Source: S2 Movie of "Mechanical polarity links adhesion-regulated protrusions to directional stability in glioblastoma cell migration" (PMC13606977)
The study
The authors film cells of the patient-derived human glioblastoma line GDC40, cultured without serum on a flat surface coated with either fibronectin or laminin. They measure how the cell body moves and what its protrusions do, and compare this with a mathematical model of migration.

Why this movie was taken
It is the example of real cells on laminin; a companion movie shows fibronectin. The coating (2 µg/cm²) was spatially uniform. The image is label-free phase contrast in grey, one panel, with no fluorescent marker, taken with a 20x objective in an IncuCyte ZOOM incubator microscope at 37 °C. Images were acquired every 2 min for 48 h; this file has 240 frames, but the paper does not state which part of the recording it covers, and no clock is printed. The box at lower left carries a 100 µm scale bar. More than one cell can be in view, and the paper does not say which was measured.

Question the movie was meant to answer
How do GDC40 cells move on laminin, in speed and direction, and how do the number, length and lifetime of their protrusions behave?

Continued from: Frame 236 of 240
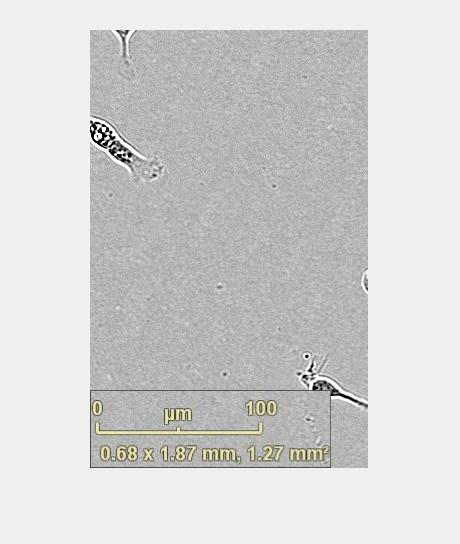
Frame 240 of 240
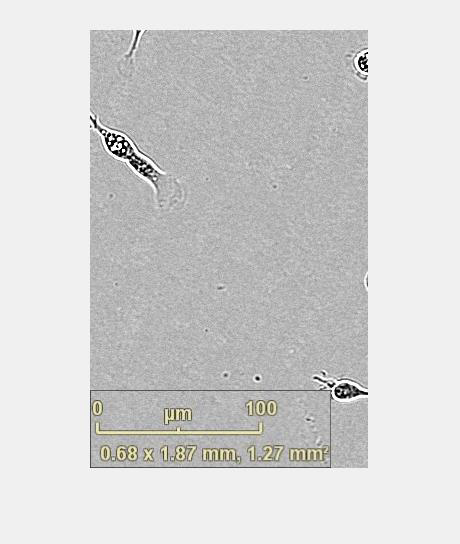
The paired glioblastoma cells consolidate their reversed front: loose ruffles at its tip give way to a thin, crosswise fan about 20 µm wide, probably a branched-actin lamellipodium gripping laminin. The pair gains about 12 µm in four frames (8 min if none were skipped): it glides, stalls as the fan spreads at frame 239, then steps about 4 µm. That order fits spreading and grip before pull. The smaller body still leads, while the larger draws out a tail.

The main cell is pulled about 12 µm toward its thick arm by frame 238, then stalls as the opposite spikes hold as a narrow, frayed arm. That arm shortens about 7 µm in the last frame without visibly moving the body, so the tug-of-war ends unresolved. The thick arm's tip is out of view, so whether it spreads a fan is unknown.

The first neighbour's fan stays anchored as its stalk thins and swings. A rounded cell enters at about 16 µm per frame, suggesting weak attachment.

Overall, travel on laminin is intermittent and often reverses, with spreading tips usually predicting direction better than length.

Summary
The glioblastoma cell moves by a tug-of-war between actin-driven arms that grip laminin, probably through integrins, while contraction, probably by myosin, pulls on them. It advances when one side lets go and stalls when opposing arms hold. Times assume 2 min per frame. In the first hour the cell reversed, met a neighbour's processes, then moved about 23 µm in 10 min (frames 26–31). All its arms were replaced by about 2 h (frame 61), and it turned by about a right angle near 2.5 h (frames 61–85). It stalled between three arms until about 3.8 h (frame 115), then ran 67 µm in the next hour (frame 145). That run followed a branch which had sprouted from an arm's shaft (frame 111). Further stalls and a turn followed (frames 145–187). From about 6.3 h the body drifted toward the line between two arm tips, and later followed a forked front that opened into a second two-arm cable (frames 191–212). The scale box hid it by about 7.3 h (frame 218). It re-emerged in an unresolved tug-of-war, ending at about 8 h.

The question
The movie answers partly. The main cell ended about 160 µm from its start, a net 20 µm/h. Speed over half-hour steps averaged about 43 µm/h. It ranged from about 10 µm/h in stalls (145–160) to 67 µm/h over an hour (115–145), with bursts near 135 µm/h (26–31). Direction persisted during runs, with reversals and turns between them (1–31, 61–85). The cell usually kept two to four arms, commonly 15–50 µm long and at most about 70 µm (85–115). Arms that could be followed lasted roughly 25–60 min, a few longer, and collapse took 2–10 min. Lifetimes are estimates by eye. In the companion movie, one cell on fibronectin spread flatter with shorter protrusions and travelled only about 40 µm net over the same number of frames. One cell per coating, the laminin one partly or wholly hidden around 213–236 and sometimes near neighbours, cannot give population values or a firm comparison.

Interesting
1. Arms often lost their frayed tip and became smooth spikes before collapsing (53–60, 160–165, 187–191, 197–200, 206–208). Active tip protrusion may maintain grip. I am moderately sure: one bare arm was still lengthening (234–235), and another stopped short of collapse when a new tuft grew beside it (193–194). Test: image actin and paxillin in tips, inhibit Arp2/3 locally, and score collapse blind.

2. The body slowed as two bent arms straightened (202–211). Arm geometry, as well as adhesion, may set speed. I am moderately sure for this one episode, since the hidden arm end limits it. Myosin's role needs its own test, because in CHO cells using α6β1 on laminin it mattered much less than on fibronectin (PMC3391238). Test: traction force microscopy with and without myosin inhibition, and laser-cutting one arm to see whether the body recoils as the tension resultant predicts.

3. Two paired bodies travelled together, reversed together and moved up to about 16 µm per frame (191–240). When they last reversed, the smaller body swung past the larger and led again (231–236). They may be siblings or adhering partners, weakly attached at first. I am sure of the coupling but unsure of its origin. Test: trace them backward in the wider recording, with nuclear and membrane labels, and perturb cadherins.

